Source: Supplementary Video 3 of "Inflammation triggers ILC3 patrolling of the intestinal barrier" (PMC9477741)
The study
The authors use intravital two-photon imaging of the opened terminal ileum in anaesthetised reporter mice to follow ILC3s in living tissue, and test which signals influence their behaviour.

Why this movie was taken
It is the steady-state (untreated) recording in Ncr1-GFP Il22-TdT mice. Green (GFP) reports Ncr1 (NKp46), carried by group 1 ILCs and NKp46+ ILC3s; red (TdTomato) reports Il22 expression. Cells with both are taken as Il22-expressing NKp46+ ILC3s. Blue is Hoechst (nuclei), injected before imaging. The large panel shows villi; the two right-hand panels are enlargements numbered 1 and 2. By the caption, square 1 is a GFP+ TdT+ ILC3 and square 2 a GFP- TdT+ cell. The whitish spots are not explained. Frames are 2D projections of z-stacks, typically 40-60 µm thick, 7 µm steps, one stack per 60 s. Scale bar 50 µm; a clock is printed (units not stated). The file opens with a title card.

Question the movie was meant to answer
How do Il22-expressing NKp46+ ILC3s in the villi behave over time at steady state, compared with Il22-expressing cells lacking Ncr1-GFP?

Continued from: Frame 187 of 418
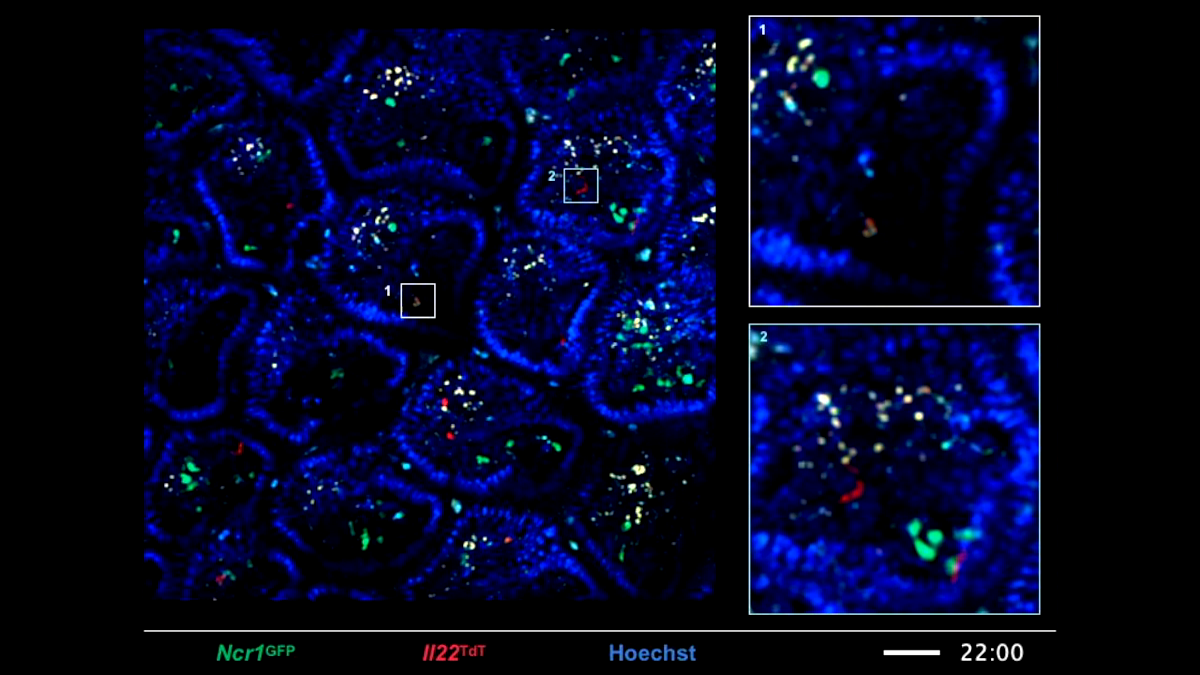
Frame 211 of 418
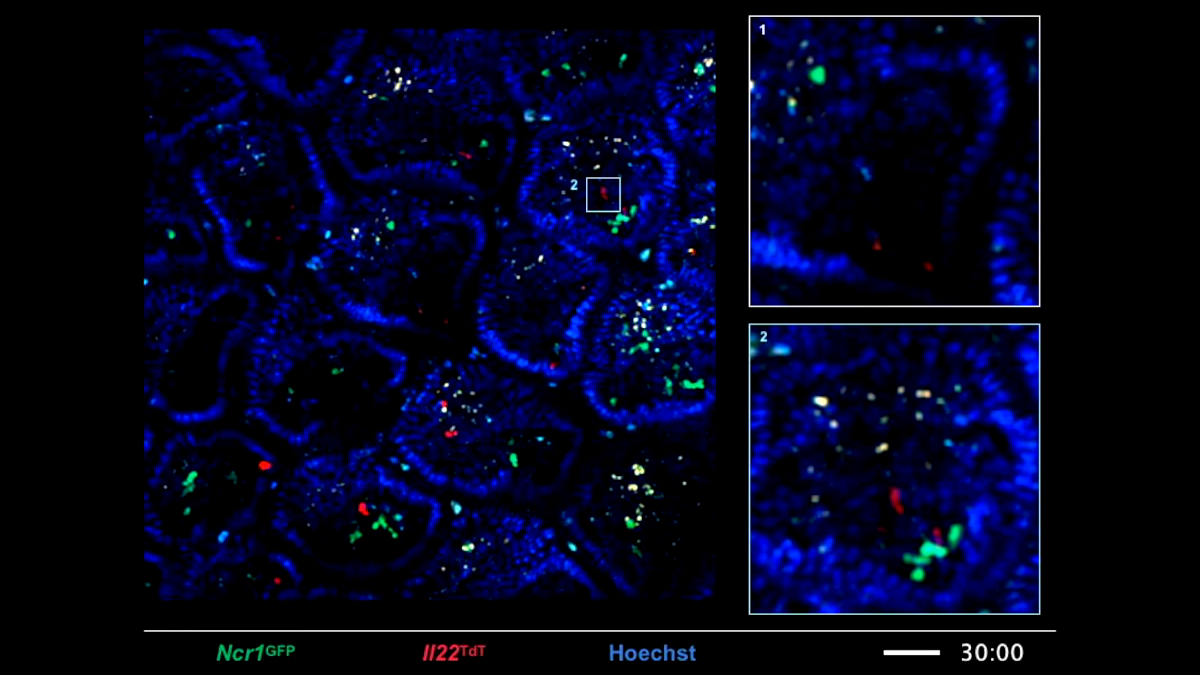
The two TdTomato-only cells in the villus of square 2 are searching the lamina propria in bursts. The boxed cell advances about 11 µm by 23:00 and pauses. It reaches 19 µm net by 30:00, though it fades at 26:00–28:00, so its path there is less certain. The second moves inward from the margin, about 18 µm net, skirting the GFP-only cluster. Its overlap with GFP at 23:00–24:00 gives way to separate, adjacent bodies, favouring contact or stacking over a double-positive identity. The GFP-only cells regroup without dispersing.

Other TdTomato-only cells crawl too: one in the lower-left villus covers roughly 25 µm toward the epithelium in eight minutes, and one appears by 25:00 beside the epithelium of the uppermost central villus and moves about 18 µm from 27:00 to 30:00. The central-villus pair stays put.

The double-positive ILC3 dims at 23:00–24:00 and loses its box, but a TdTomato body with weaker GFP returns at 25:00 about 5 µm away and stays within about 4 µm of there to 30:00. GFP is barely detectable at some of these times, so its identity is probable rather than certain. A separate TdTomato-only speck appears near it by 28:00 and moves off 5–8 µm per minute, which is more likely another cell than a fragment. Whitish spots dim widely at 30:00, suggesting a depth shift that could explain weak signals then.

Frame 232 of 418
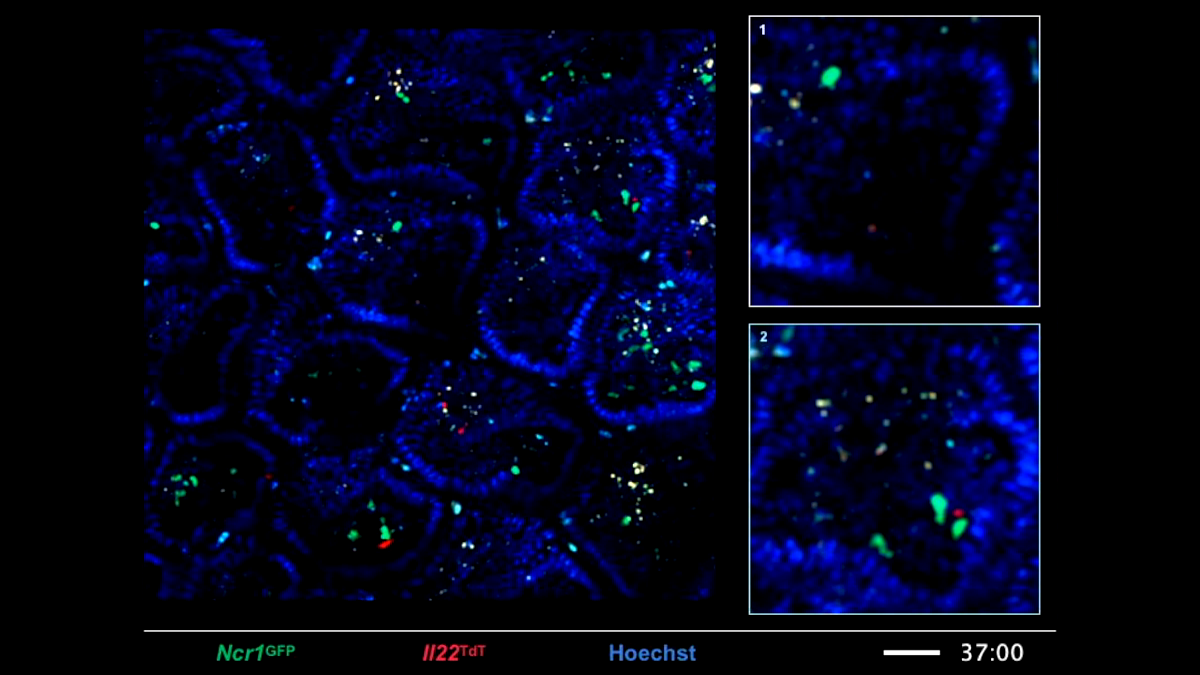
The lymphocytes in the villus of square 2 scatter and reshuffle, and the GFP-only cells now travel as readily as their Il22-expressing neighbours. The cluster opens by 33:00: one cell crawls about 20 µm along the flank, then doubles back most of the way, while another moves a similar distance in the opposite direction. Fast reversals suit local searching, but these could be group 1 ILCs, so they do not settle how NKp46+ ILC3s behave.

The boxed TdTomato-only cell advances about 7 µm by 31:00, but at 32:00 TdTomato overlaps a GFP-only cell where the second TdTomato cell had been. The two can no longer be told apart. The signal fades, and by 37:00 a compact TdTomato body lies between two GFP cells, clearly separate, which again favours contact or stacking.

Other TdTomato-only cells are on the move: one in a lower villus crawls nearly 40 µm past GFP-only cells, one in the uppermost central villus about 25 µm by 36:00, and one of the central-villus pair begins to creep, about 10 µm, away from its fixed partner.

The double-positive ILC3 probably still holds its post without its box. A compact body with both signals is there at 31:00–34:00 and again at 36:00–37:00 after nearly fading at 35:00, never more than about 9 µm from its starting place once slow tissue drift is allowed for. It shifts nearly 8 µm across the gap, so it is resident, not fixed.

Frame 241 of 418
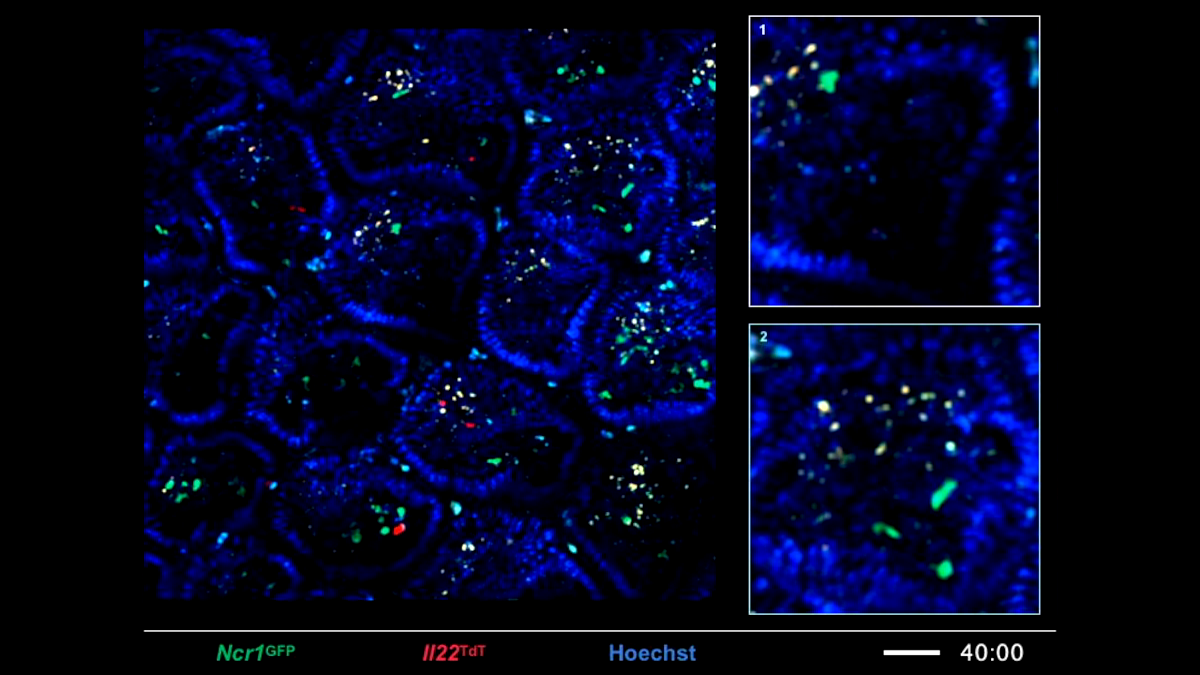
The GFP-only cells in the villus of square 2 keep dispersing. One crawls steadily toward the villus margin, about 19 µm in three minutes, stretching as it leaves its neighbour and then rounding up. Two others shift only several micrometres while rounding and elongating, so movement stays uneven from cell to cell. Without Il22-TdTomato, these may be group 1 ILCs rather than ILC3s.

The TdTomato body between them dims at 38:00 and is gone by 39:00. Reporter decay is too slow to explain this, so it probably left the sampled depth. Whitish spots brighten widely only at 40:00, after the loss.

The lower-villus TdTomato-only cell advances at roughly 6 µm per minute, and one of the central-villus pair creeps another 9 µm while its partner stays fixed. In the uppermost central villus a TdTomato body returns at 38:00 after a one-minute gap, pauses, then lies almost 20 µm away at 40:00. It is probably the crawler already there, now reversing.

In square 1, the double-positive ILC3 still shows both signals at its post at 38:00, is barely detectable at 39:00 and is gone at 40:00. It does not return as the whitish spots brighten, so it may have moved out of depth or fallen below detection. Up to then it had stayed within about 10 µm of its starting place.

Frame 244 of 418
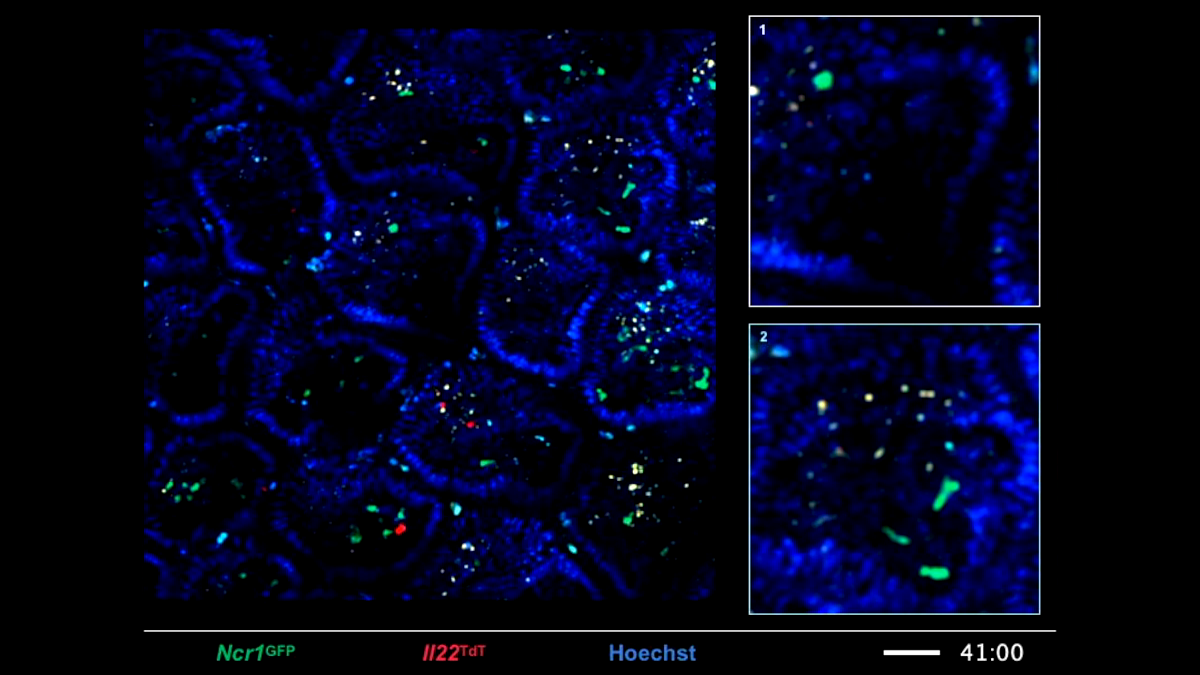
The GFP-only cells in the villus of square 2 mostly reshape over this minute instead of travelling. The cell that had rounded up near the villus margin stretches into a bar and shifts only about 4–5 µm along the margin. Its neighbour broadens at one end into a forked front but hardly moves, and a third, slender cell slides about 5 µm. A forked end could be two competing protrusions before a choice of direction, although one step cannot show which will win. As before, these may be group 1 ILCs.

The lower-villus TdTomato-only cell stalls, moving about 2 µm after its recent 6 µm per minute, so its crawling is also intermittent. The central-villus pair holds its place for this minute, the creeping member included.

TdTomato cells in the uppermost central and upper-left villi almost fade out, but whitish spots dim in several villi too, so a depth shift is likelier than reporter loss. Square 1 still lacks an identifiable double-positive ILC3; only a GFP-only cell remains, rounding up in place.

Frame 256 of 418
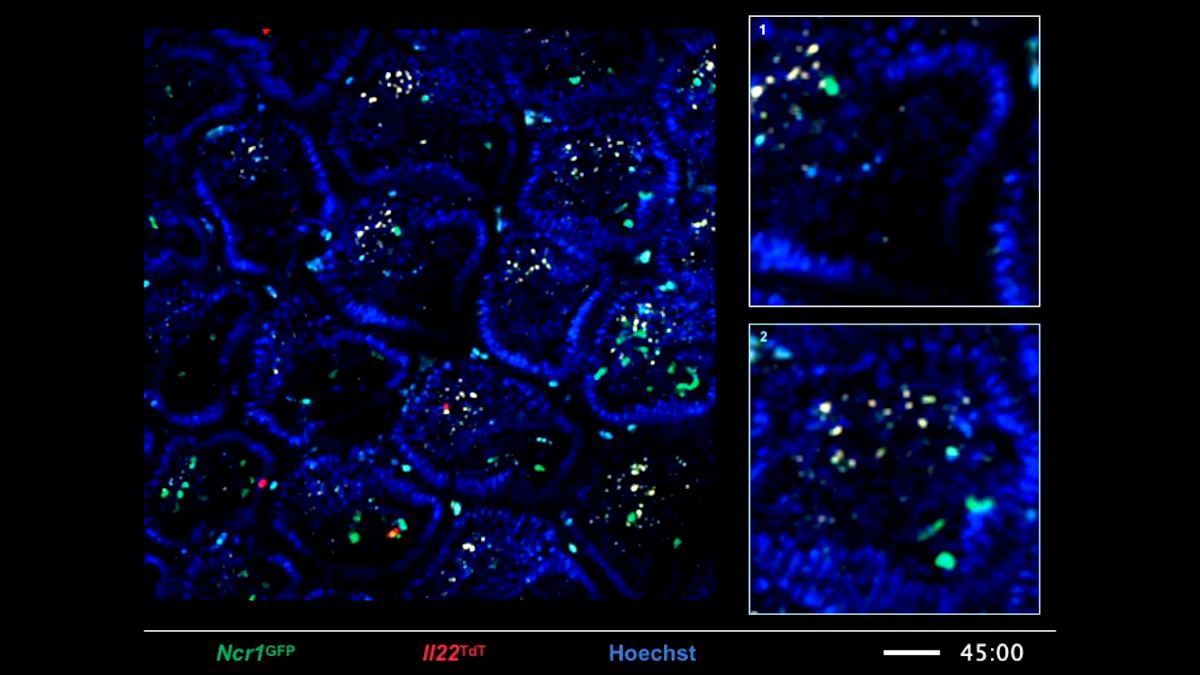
The forked GFP-only cell in square 2's villus has apparently resolved its competing protrusions. It sends an arm toward the epithelial flank at 42:00, then its body follows, fastest between 42:00 and 44:00, before it slows about 15 µm from its start. The slender cell covers a similar net distance, half of it in the last minute, while the third rounds up and moves only about 7 µm. Neighbours sharing one niche thus crawl and pause out of step, which suggests individual searching rather than a shared directional cue. They may still be group 1 ILCs.

The lower-villus TdTomato cell shifts only about 6 µm and partly overlaps a GFP cell by 44:00–45:00. Contact or stacking is more likely than sudden Ncr1-GFP expression. Another TdTomato cell brightens at the lower-left villus margin by 43:00 and stays there.

One central-villus pair member is lost at 45:00, but whitish spots brighten widely then, so a depth shift could explain it. Square 1 still has no identifiable double-positive ILC3.

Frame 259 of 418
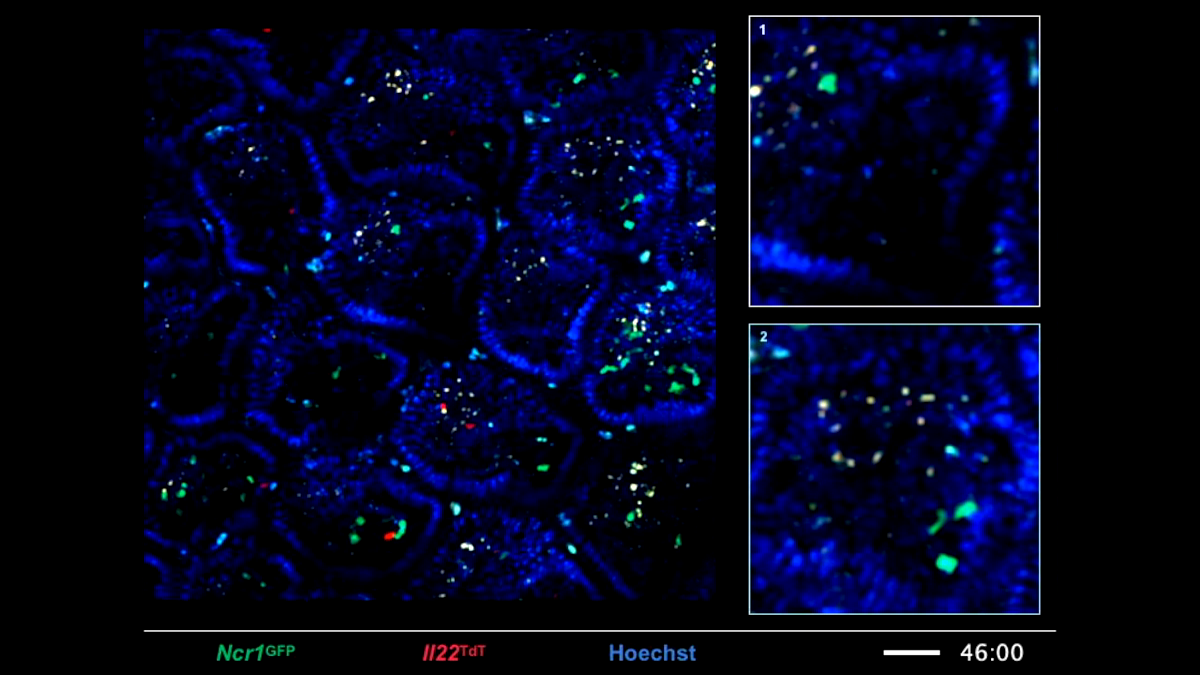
The GFP-only cells in square 2's villus keep searching back and forth. The forked cell draws its arm in from the epithelial flank and compacts, its body slipping back about 6–7 µm, so the direction I thought it had chosen did not last. The slender cell bends and slides about 5 µm toward it, leaving the two almost touching, while the third, rounded cell barely moves. A brief contact is possible, but shared space in the stroma would look the same.

In the lower villus, the TdTomato cell shifts about 6 µm and gathers into a compact body. The GFP cell it overlapped is now a separate crescent beside it, favouring contact or stacking over new Ncr1-GFP expression.

The missing central-villus TdTomato cell probably returns, supporting a sampling gap instead of departure, while the lower-left marginal cell nearly fades. Whitish spots dim widely, so a depth shift may contribute to both. Square 1 still offers no double-positive ILC3.

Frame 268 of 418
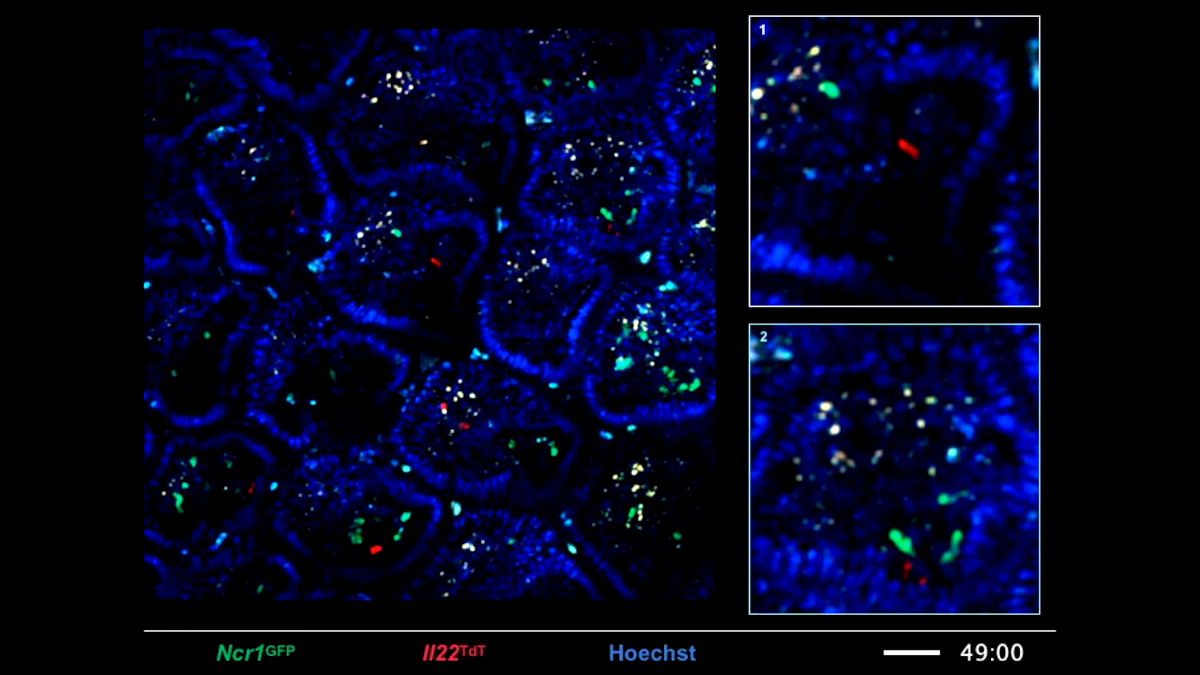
An Il22-expressing cell is moving through the villus of square 1 again. Its TdTomato is a faint speck at 47:00 and a bright bar by 49:00, too quick for new reporter, so it probably entered from another depth. It swings its long axis and shifts about 10 µm in two minutes while the epithelium holds still. No GFP is visible, so it could be a different, TdTomato-only cell; it cannot restore the double-positive ILC3's record of residence.

In square 2's villus, the formerly rounded GFP-only cell breaks its pause, stretching and crawling about 20 µm toward the core in three minutes. The near-touching pair separates, consistent with only brief contact: one slides roughly 10 µm while the other holds back and extends a thin process. TdTomato specks appear near the crawling cell at 49:00, but whitish spots brighten then too, so depth may explain them.

The lower-villus TdTomato cell resumes about 6 µm per minute and clears its GFP neighbour, further supporting earlier contact or stacking. The central-villus pair stays put.

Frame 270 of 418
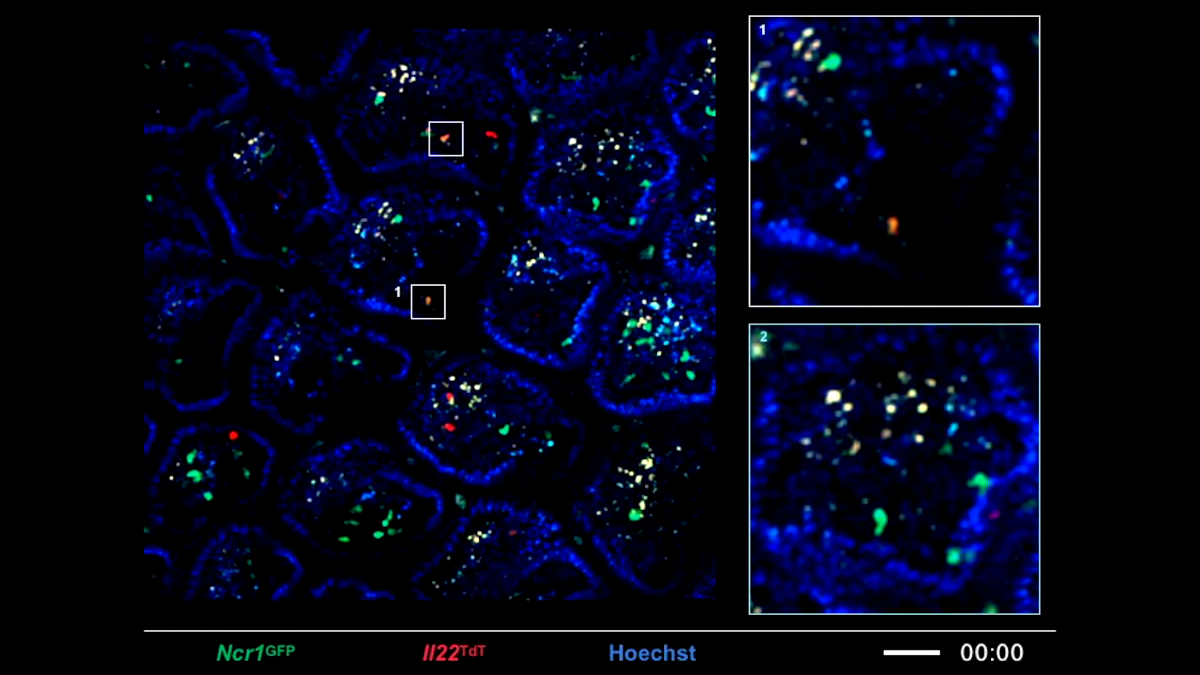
The sequence has apparently restarted: the clock returns to 00:00, and the first tissue arrangement is back, including the compact double-positive ILC3 in square 1. Its return is therefore not a homecoming or renewed reporter expression, and the apparent rearrangement of GFP-only cells in square 2's villus is not migration.

The two ends of the recording can still be compared. One cell of the central-villus TdTomato pair lies within 2 µm of its starting place after 49 minutes, once slow tissue drift is allowed for, and keeps the same whitish neighbour, which shows local residence without visible Ncr1-GFP. Its partner, if it is the same cell, ends about 20 µm away, so even this pair is not uniformly stationary. A GFP-only cell in square 1's villus sits beside the same whitish cluster at both times. The late TdTomato cell there lies about 34 µm from the ILC3's starting post and lacks visible GFP, so the two cannot be linked.

The other boxed cell, in the uppermost central villus, again shows both signals, unlike its TdTomato-only neighbour. It was one of the two cells that crawled there in the first minutes, so a mobile double-positive ILC3 remains possible.

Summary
ILC3s in the villus lamina propria lie beneath the epithelium, which is known from other work to answer their IL-22 with defence and repair. Their movement sets how much epithelium each can serve. The double-positive ILC3 in square 1 reshaped repeatedly and dropped out of the sampled depth at times, yet it probably stayed within about 10 µm of its starting place until 38:00, well after its box ended; it was gone by 40:00. A second boxed cell with both signals, in the uppermost central villus, crawled about 23 µm in eight minutes before it was lost. The TdTomato-only cell in square 2 appeared at 07:00–08:00. It crawled in bursts up to about 12 µm per minute, crossed the villus core by 18:00, then turned back. It was lost among its neighbours after about 32:00. Other TdTomato-only cells crawled, paused or stayed put, and GFP-only cells clustered by 22:00 and scattered from 31:00. The tissue drifted only slowly, less than 10 µm in all, so the larger displacements were cellular. The clock reached 49:00 and then restarted at 00:00, so frame 270 is not a later state.

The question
The movie answers partly. The NKp46+ Il22-expressing ILC3 in square 1 was poorly motile: it reshaped and repositioned by about one cell width over 38 minutes (frames 121–237), although its GFP was weak at times after 24:00. The square 2 cell lacking Ncr1-GFP finished about 30 µm from its 09:00 position by 22:00, after a much longer, winding path (frames 148–187). That supports the authors' contrast for this pair. It does not establish a rule for the populations. The other boxed cell with both signals was mobile (frames 127–147). Among TdTomato-only cells, one never left its place and its partner held for about 30 minutes before creeping away. Depth losses limit all tracks, and the title's conclusion is not evidence.

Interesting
1. The boxed cell in the uppermost central villus carried TdTomato with GFP and crawled, beside a clearly TdTomato-only neighbour that crawled too. Some NKp46+ ILC3s may be mobile at rest, or two cells may have been stacked in depth. Confidence in the movement is high, in its identity moderate. Test: finer z-steps, spectral unmixing, and tracking many double-positive cells.

2. One TdTomato-only cell in the central villus stayed within 2 µm of its place, touching the same whitish spot, for 49 minutes, while its partner, if followed correctly through a faint spell at 10:00–20:00, moved some 25 µm after 30:00. The first could be an NKp46-negative ILC3 held by a phagocyte, and the crawlers may be T cells. Confidence in residence of the first is high, in the explanation low. Test: add T-cell and phagocyte reporters, then deplete the phagocytes.

3. GFP-only cells gathered, scattered and reversed direction while individuals paused out of step (18:00–49:00). This suggests local searching, perhaps by group 1 ILCs. Confidence in the movement is high, in purpose or identity low. Test: RORγt fate-mapping with T-bet or Eomes reporters, then block chemokine receptors and measure turning and displacement.

